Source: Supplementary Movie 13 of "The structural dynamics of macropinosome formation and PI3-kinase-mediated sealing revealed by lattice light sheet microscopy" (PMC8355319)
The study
The authors use lattice light sheet microscopy to film the plasma membrane of living mouse macrophages in three dimensions, together with a reporter of PI3-kinase (PI3K) activity, to study macropinocytosis, the uptake of extracellular fluid into large vesicles called macropinosomes.

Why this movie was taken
It shows a fetal liver macrophage treated with the bacterial cell wall component LPS (100 ng/ml for 24 h before imaging, and kept in LPS during imaging); a separate movie shows an untreated cell. Left: isosurface of the membrane probe Mem-mNG (mNeonGreen), a solid surface that hides the interior. Right: volumetric intensity view of the same volume, with Mem-mNG in green and AktPH-mSc (mScarlet-I, binds the PI3K products PIP3 and PI(3,4)P2) in magenta; overlap looks white. The clock reads minutes:seconds, 00:00 to 09:10, about 7.4 s per frame over 75 frames. Region about 68 x 69 x 16 µm; no scale bar. The supplementary description available for this movie is missing, so the panel layout is inferred from the matching figure and sister movies.

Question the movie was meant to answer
How do the cell surface, internal vesicles and PI3K reporter behave over time in an LPS-treated macrophage?

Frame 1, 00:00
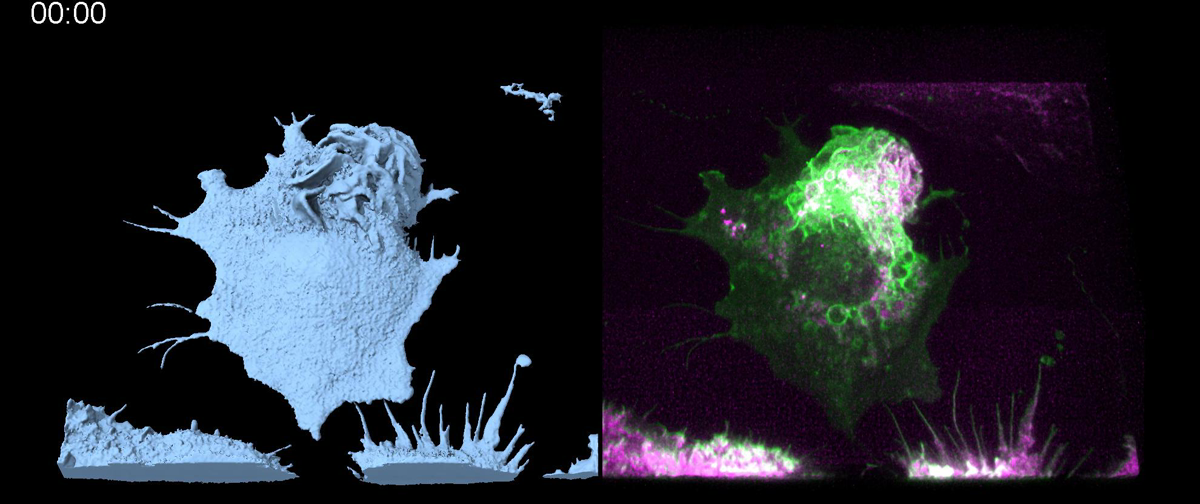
This fetal liver macrophage, exposed to LPS for a day, is spread flat yet has gathered its surface activity at one pole. Macrophages drink by pushing out actin-driven membrane sheets, or ruffles, that fold and fuse to trap fluid in macropinosomes. PI3K normally supports cup closure by making PIP3, which is converted to PI(3,4)P2; AktPH binds both, while Mem-mNG outlines all the membrane it labels. The movie can therefore test where an LPS-activated cell ruffles, whether PI3K signal accompanies those ruffles, and what becomes of the vesicles.

At the start, tall, curved sheets crowd a raised dome, whereas the broad remaining surface is nearly smooth and ends in pointed corners and thin fibres, probably filopodia or retraction fibres. AktPH is strongest in the dome, overlapping Mem-mNG, which suggests concentrated PI3K products, although the dome's thickness and unbound reporter also add signal. Membrane-ringed vesicles pack beneath the dome and along one side of a dim round area, probably the nucleus. Most of the larger rings there carry little AktPH, as expected of macropinosomes past their early PI3K stage, but one frame cannot show their origin. A small AktPH-rich cluster lies in the flat region away from the dome; its identity is unclear.

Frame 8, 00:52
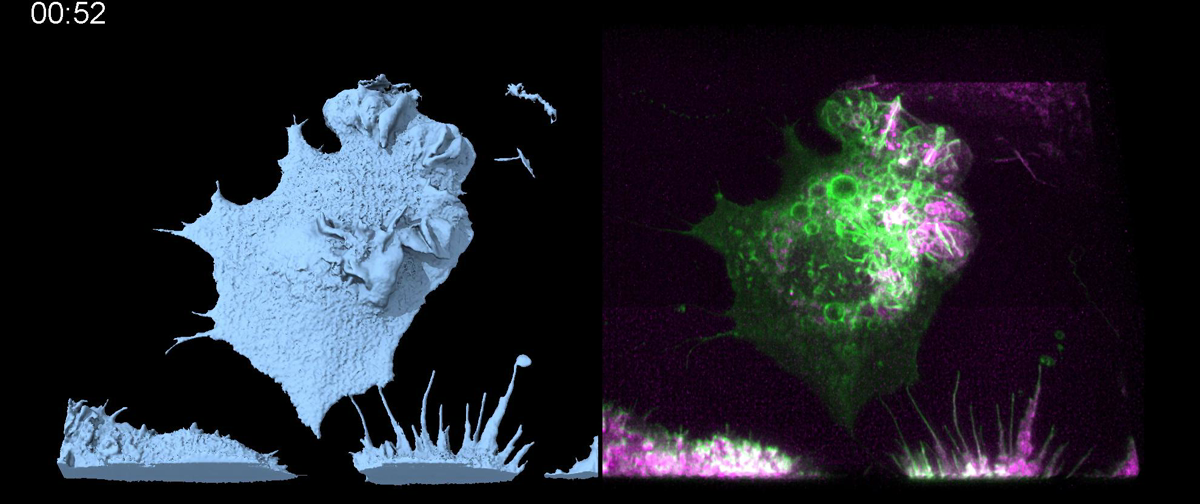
The macrophage is unfolding its ruffled pole: the compact dome flattens and its outer margin advances by roughly 5 µm in under a minute, a pace consistent with actin polymerization pushing the edge. The margin breaks into rounded, ruffled lobes, overrunning small side projections. Other ruffles shift inward toward the nucleus, leaving smoother membrane between the two zones. Retrograde actin flow, or new ruffles forming progressively farther back, could explain that shift.

As the dome thins, AktPH stays concentrated in individual folds and the advancing lobes, where it is strong relative to Mem-mNG. This supports local PI3K products rather than thickness alone. The small AktPH cluster in the flat region fades by about 00:29.

Just behind the folds, a large membrane-ringed vesicle, with little AktPH, becomes conspicuous from about 00:29. It is probably a macropinosome, but no closing cup is resolved, and flattening may simply have exposed an existing vesicle.

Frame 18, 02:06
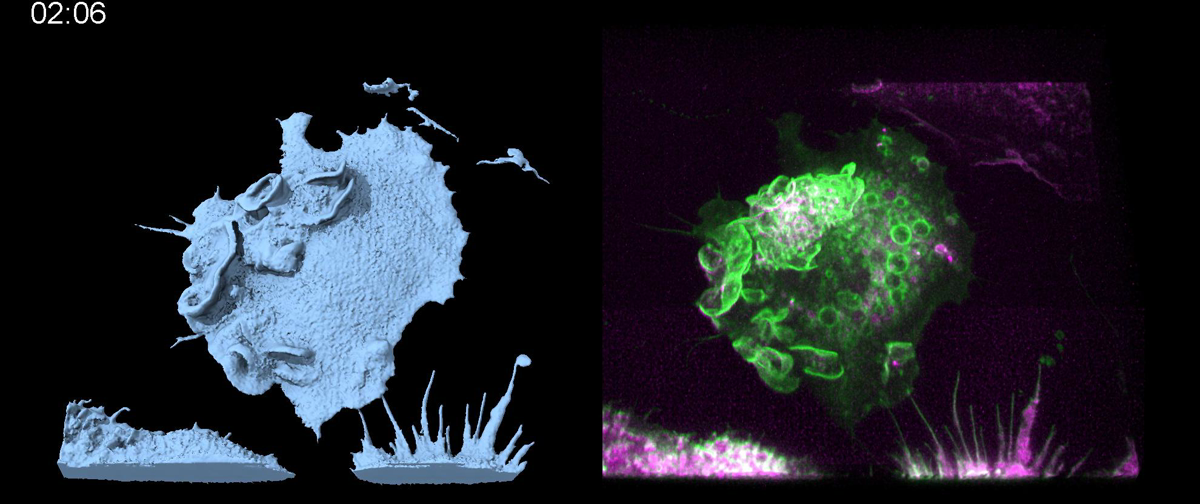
The macrophage shifts its ruffling to the opposite side in about a minute, so the pole noted at the start was only temporary. A sheet rises at the formerly quiet edge from about 01:06, while the central folds are still active, then more sheets appear along that side. The central folds flatten by 01:51. This overlap suggests new sites of actin assembly rather than one ruffle crossing the cell, perhaps because actin networks there have recovered as the old ones become spent.

By 02:06 several new sheets curl into open, rimmed cups, which could trap fluid, but none is seen sealing. Most of their rims are rich in Mem-mNG with little AktPH; strong overlap is confined mainly to one cluster. High PI3K product levels therefore do not accompany every ruffle.

At the old pole, the AktPH-rich folds break up from about 01:07 into many rounded or ring-shaped bodies, mostly 1–2 µm wide. They stay bright after the surface above flattens, then fade in turn between about 01:29 and 02:06. That order suggests a burst of small macropinosomes that close and then lose their PI3K products, although sealing is unresolved and some bodies may be collapsed folds. AktPH-poor vesicles up to about 3 µm wide remain beneath the smooth surface.

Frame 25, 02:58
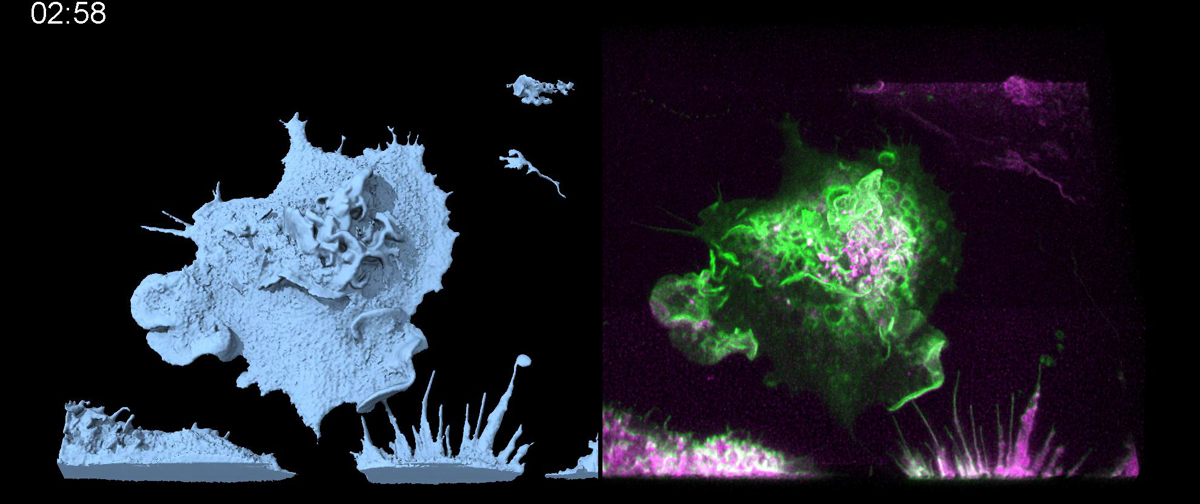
The macrophage is now ruffling at its centre and edge at once. The AktPH-rich cluster beside the upper cups spreads roughly 10 µm inward in under a minute, and by 02:43 its low folds have become a tall, branching tangle over the field of older vesicles. Retrograde actin flow may carry the folds, but because they multiply and change shape along the way, a spreading wave of new assembly is also likely. AktPH is strong relative to Mem-mNG within the tangle, while the tall sheets around it stay AktPH-poor, so PI3K products again mark particular folds.

The side cups flatten or merge into a rounded lobe that pushes outward. None visibly seals, so some were probably abortive, though closure beneath the folds could be missed. At another edge, a small AktPH-bearing bump expands into a thin lobe by 02:43; AktPH weakens as it spreads, and its Mem-mNG-rich rim then lifts into a new ruffle.

The tangle hides many older vesicles, so their fate is unresolved.

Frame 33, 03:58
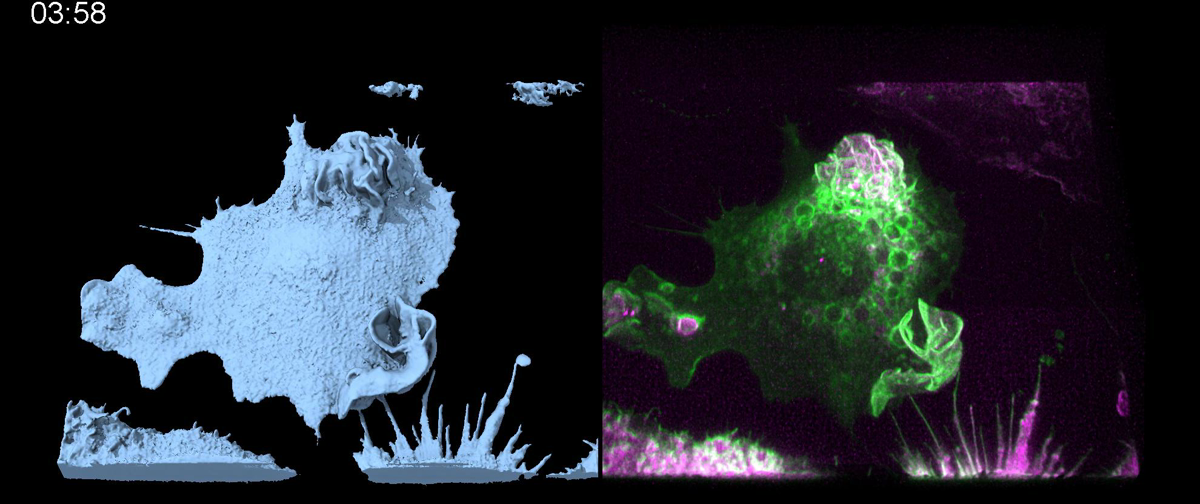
The macrophage clears its central ruffles and concentrates them near one edge, leaving probable new macropinosomes both behind them and in the side lobe. The tangle's AktPH-rich folds shift about 10 µm in a minute and compact into a dome by 03:58. Ruffles seem to disassemble behind while persisting or re-forming ahead, fitting a travelling zone of actin and PI3K activity. In its wake, AktPH-rich bodies about 1 µm wide, some ring-shaped, lie over the nucleus around 03:13–03:28; by 03:43 the membrane above is smooth and only a few bright points remain. Small macropinosomes losing their PI3K products would look like this, though collapsing folds could too.

In the side lobe, AktPH outlines an elongated compartment and an adjoining pair by 03:13, beneath only low bumps. They are probably newly closed macropinosomes, although sealing is not resolved. The elongated one loses nearly all its AktPH by 03:58 but keeps its Mem-mNG outline, while one of the pair, 2–3 µm wide, stays bright. Some side cups may therefore have succeeded. AktPH also gathers at the lobe's spreading tip from about 03:43.

Elsewhere, an edge ruffle curls into a tall, still-open cup with little AktPH. The clearing tangle reveals many AktPH-poor vesicles around the nucleus: some probably persisted, others may be new.

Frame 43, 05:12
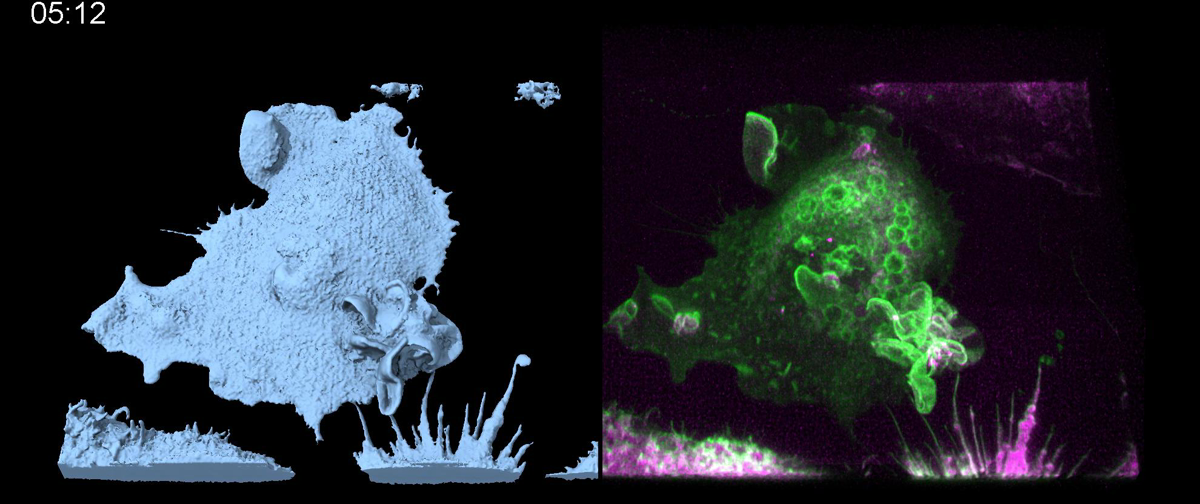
The macrophage dismantles the ruffled dome and starts ruffling at a new site far from any edge, while AktPH flares in several probable new macropinosomes. The dome's folds part and flatten by 04:50, while its margin spreads into broad lobes. AktPH condenses there by 04:27–04:35 into a bright, lumpy focus beside a ring under 2 µm wide. As the surface flattens, the ring dims and the focus narrows into an AktPH-lined oval by 05:12, which favours internalised compartments over a simply collapsing fold. One AktPH-poor lobe edge then lifts into an upright flap.

Over the nucleus, tiny folds appear from about 04:20, grow into a curved ruffle roughly 5–7 µm across, and have largely flattened by 05:12. Starting on smooth membrane, they probably reflect local actin assembly rather than folds carried from the edge. They carry moderate AktPH, and from about 04:50 a ring about 2 µm wide brightens at the ruffle's base, possibly a small macropinosome.

The tall edge cup folds inward and multiplies into petals. AktPH enters its core around 04:35, after the walls rose, so strong PI3K signal is not needed to raise them but may support later folding or closure; in stimulated macrophages, PIP3 rises transiently before cup closure [PMC4310286].

In the side lobe, the bright compartment dims by 04:13, its neighbour flares from 04:20 to about 04:42, then both fade. Another group at the lobe's tip peaks near 04:20 and has lost most AktPH by 05:12, keeping its Mem-mNG rings. Such separate pulses suggest closures at different times. A row of AktPH-poor vesicles persists beside the nucleus.

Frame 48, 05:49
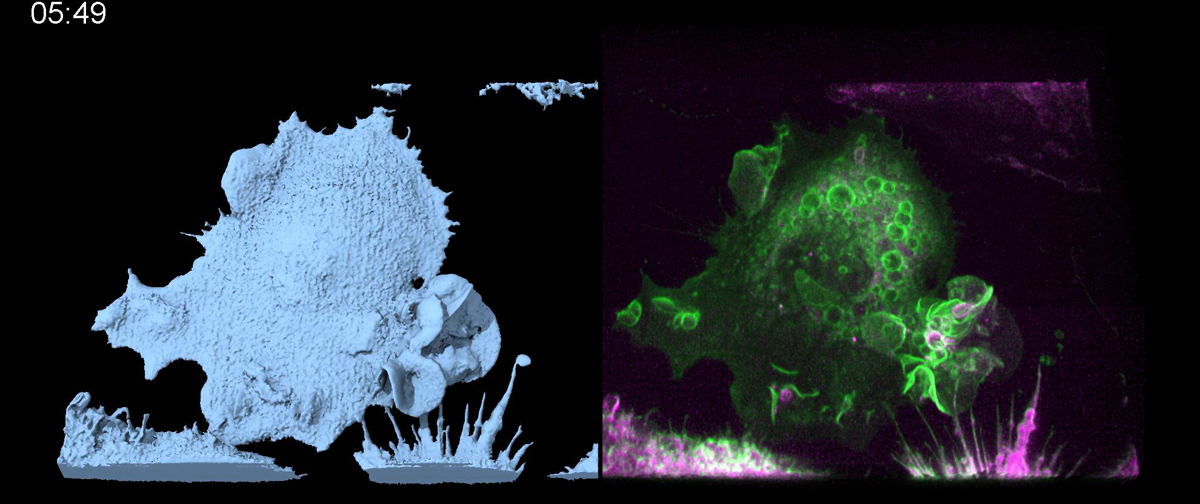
The macrophage opens its petalled edge cup outward while probable macropinosomes elsewhere lose their PI3K products. In the side lobe, the adjoining compartments lose almost all their AktPH by 05:49 but keep Mem-mNG rings under a low bump, strengthening the case that they sealed earlier. At the old pole, the oval left by the earlier AktPH focus brightens again at 05:27 beneath smooth membrane, then fades. A rise after the surface has flattened suggests continued PI3K activity on an internal compartment, although refolding of the oval could also concentrate the signal.

The cup's petals broaden, and its outermost sheet pushes past the cell edge. One inner petal folds onto the cell body and flattens by 05:49, apparently abortive. AktPH, spread through the cup's core before, concentrates by 05:42–05:49 in two membrane-ringed compartments deep among the petals, where small cups may be closing, though no seal is resolved.

A quiet edge beside the neighbouring cell advances about 5 µm from 05:19, raising small folds around an AktPH-rich spot. The AktPH-poor upright flap collapses. Over the nucleus, the ruffle finishes flattening by about 05:34, and its AktPH-bearing ring fades; a vesicle about 1 µm wide with little AktPH remains beneath, so this site too may have taken up fluid. The older vesicles persist.

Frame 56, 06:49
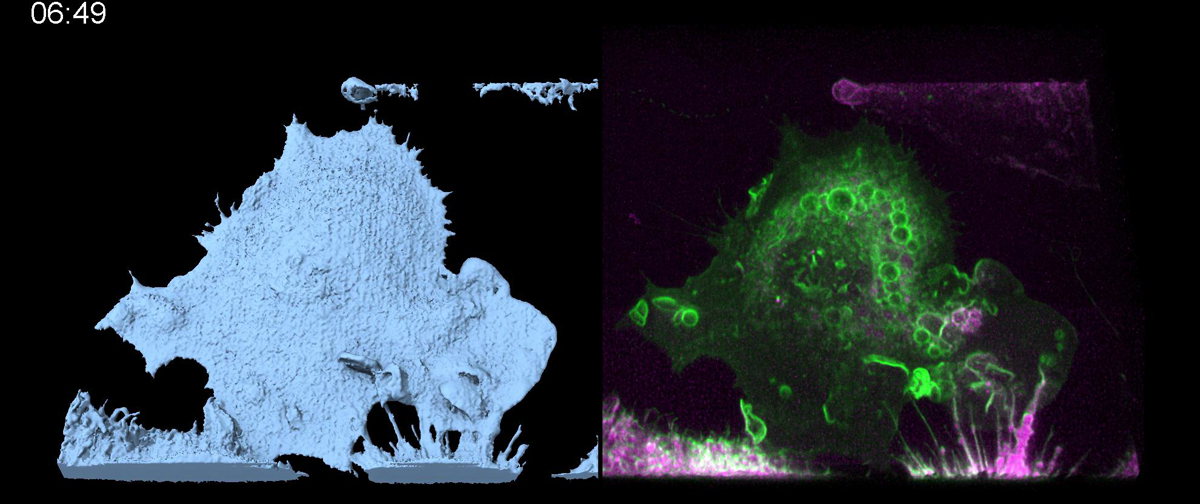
The macrophage is probably completing a burst of fluid uptake at the petalled cup, while the cup's outermost sheet flattens into a thin, AktPH-poor lamella that advances about 6–7 µm in a minute. The two AktPH-ringed compartments are brightest around 05:49–06:05; as the petals above fold down they join a honeycomb of membrane-ringed compartments, up to about 2–3 µm wide, and lose most of their AktPH by 06:26. By 06:41 mostly low membrane covers the group, so several are probably newly sealed macropinosomes, although no seal is resolved. Next to them, a new AktPH spot at 06:19 is followed by a second cluster of rings that brightens by 06:41, as expected if uptake there ran later.

Beside the neighbouring cell, the AktPH-rich spot becomes a small AktPH-poor ring by 06:12, probably a macropinosome maturing; the crescent ruffle near it collapses without visible closure. An AktPH-poor flap between the old pole and side lobe also flattens by 06:12.

From about 06:26 small AktPH-poor folds reappear over the nucleus, so that site can restart actin assembly. In the side lobe, the probable macropinosomes that lost AktPH earlier keep their places and sizes, and the older vesicles beside the nucleus persist.

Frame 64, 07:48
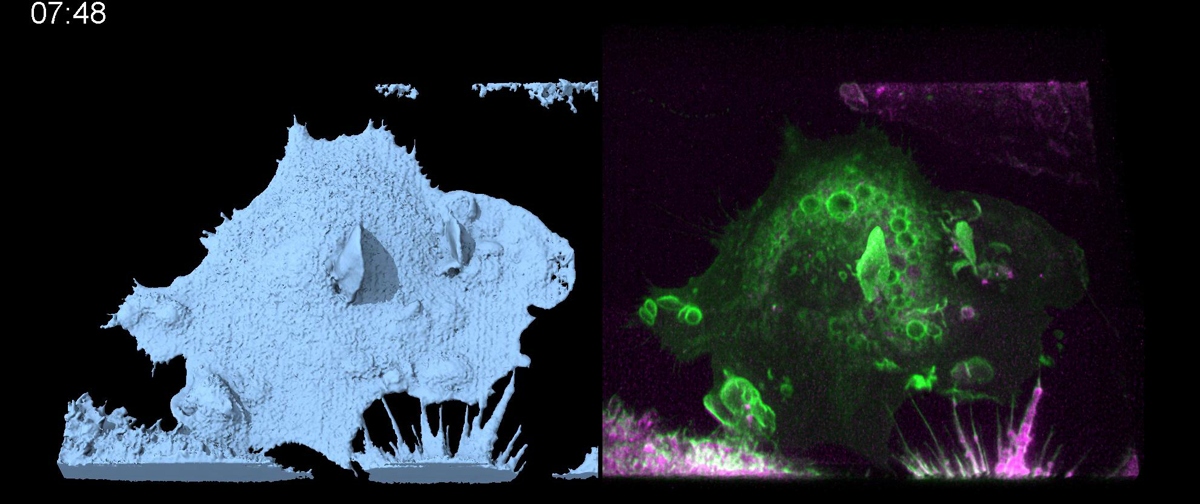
The macrophage is probably completing another uptake event along the side facing the neighbouring cell, beside the lamella. AktPH rises in an open, ridged cup there and peaks around 07:11–07:18 in two chambers that share one membrane wall. By 07:26–07:33 a low bump covers them. One chamber loses its AktPH first, by 07:33; the other is still fading at 07:48, when the wall between them remains and the pair spans about 5–6 µm. That order fits closure followed by loss of PI3K products within tens of seconds, at a different moment in each chamber, although sealing is unresolved. The second vesicle cluster from the former petalled cup condenses into one bright compartment by 07:33, which is weak by 07:48.

The lamella's leading edge swings round: one lobe spreads about 6–8 µm outward while the adjacent margin withdraws, suggesting that actin-driven protrusion is redirected locally. AktPH spots appear among curled ruffles at the lobe's base, then mostly fade as an upright, AktPH-poor flap rises.

Beside the nucleus, an AktPH-poor sheet grows from a small fold at 07:11 to roughly 10 µm long, again showing that ruffling needs neither an edge nor strong PI3K signal. Another ruffle over the vesicle cluster collapses. At the far end of the neighbour-facing side, an AktPH-poor ruffle curls into a rounded cup, where small AktPH spots appear by 07:41; its closure is uncertain.

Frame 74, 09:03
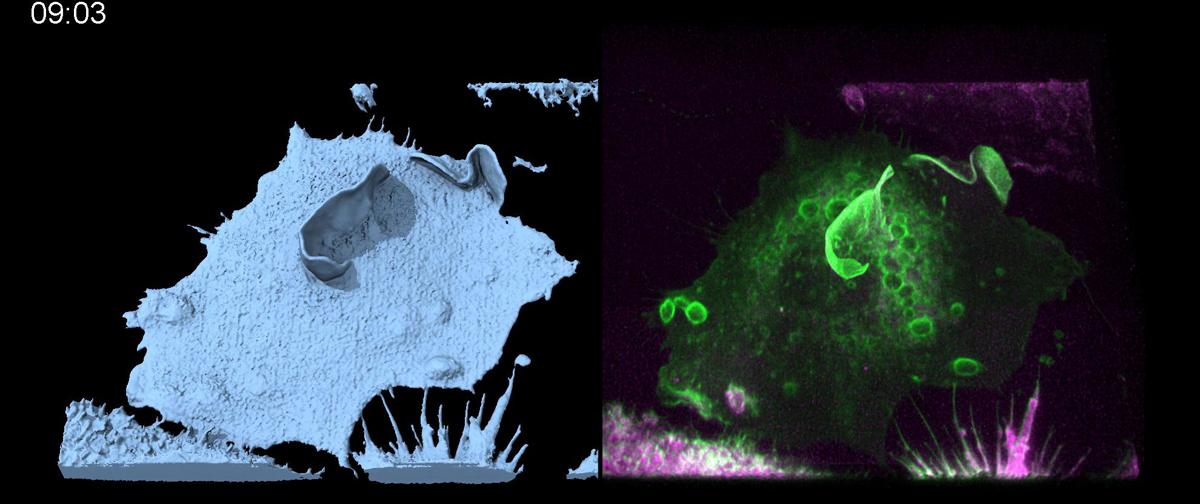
The macrophage is building its largest dorsal cup while probably completing uptake elsewhere. The AktPH-poor sheet beside the nucleus lengthens to about 15 µm and curls at both ends into a broad, still-open cup. Growth continues without strong PI3K signal, probably through actin assembly along the sheet's base and rim.

At the lamella's base, the upright flap collapses by 08:25 as a new lobe bulges from the nearby margin. The lobe carries faint AktPH, rounds out by 08:40, then lifts its AktPH-poor rim into a long, wavy ruffle by 09:03. This repeats the earlier sequence of thin spreading followed by rim lifting. The lamella's outer end meanwhile narrows to a point.

The rounded cup at the far neighbour-facing end sinks to a low bump by 08:25. AktPH first clings to its compartment as a few bright spots, then spreads around the whole wall after 08:40, as the compartment contracts from about 4 µm to under 3 µm. AktPH strengthening after the surface has flattened suggests PI3K products peaking on a closed macropinosome, although contraction concentrates the signal and sealing is unresolved.

Of the two adjoining chambers nearer the lamella, the one that kept AktPH longest fades and disappears by about 08:03, by collapse or by joining its neighbour. The AktPH-poor oval that remains narrows from about 3.7 to 3.2 µm without regaining AktPH, consistent with a maturing macropinosome losing fluid and membrane; other macrophage macropinosomes shrink as ions and water leave [PMC9630563].

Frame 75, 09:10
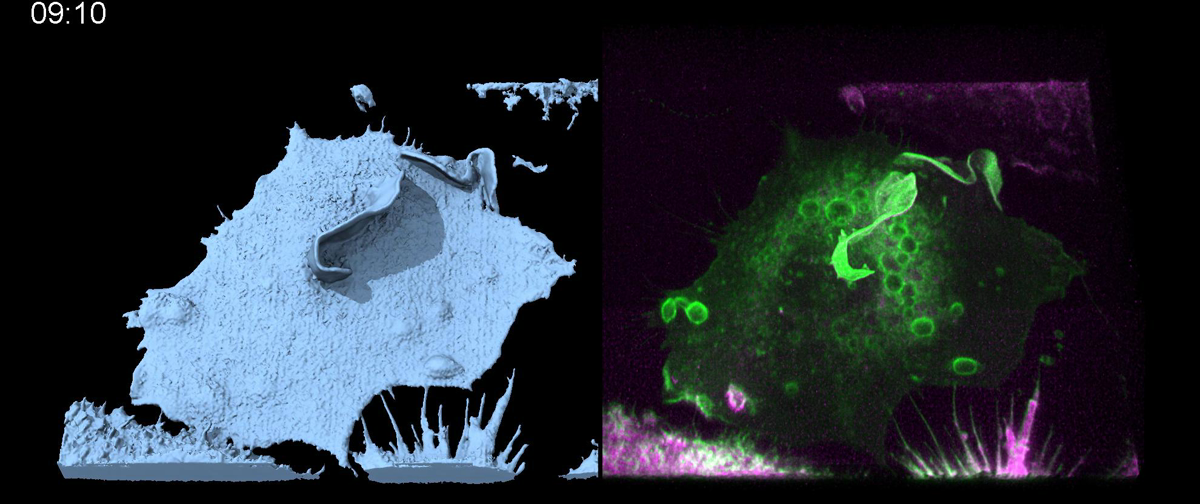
The macrophage is folding its large dorsal ruffle inward, a possible prelude to closing. Over this last 7 s the wall swings upright and its rim moves about 2–3 µm toward the enclosed side, while the end nearest the cell edge tips over and exposes its outer face. One side remains open, so it is still a curved wall rather than a complete cup, and the movie ends before showing whether it seals or collapses. AktPH stays low along it, so strong PI3K signal is not needed for this inward bend, which probably comes from uneven actin assembly or contraction across the sheet.

The ruffle at the lobe's edge also changes its tilt but stays open. The compartment at the neighbour-facing end brightens further with AktPH as it contracts, so the low AktPH on the dorsal wall is not simply a failing reporter. The older vesicles stay AktPH-poor.

Across nine minutes, this LPS-treated cell repeatedly relocates its ruffling while spreading from roughly 1,000 to 1,600 µm² and becoming less AktPH-bright overall. AktPH marks selected folds and probable newly closed compartments, then fades, whereas many AktPH-poor vesicles persist.

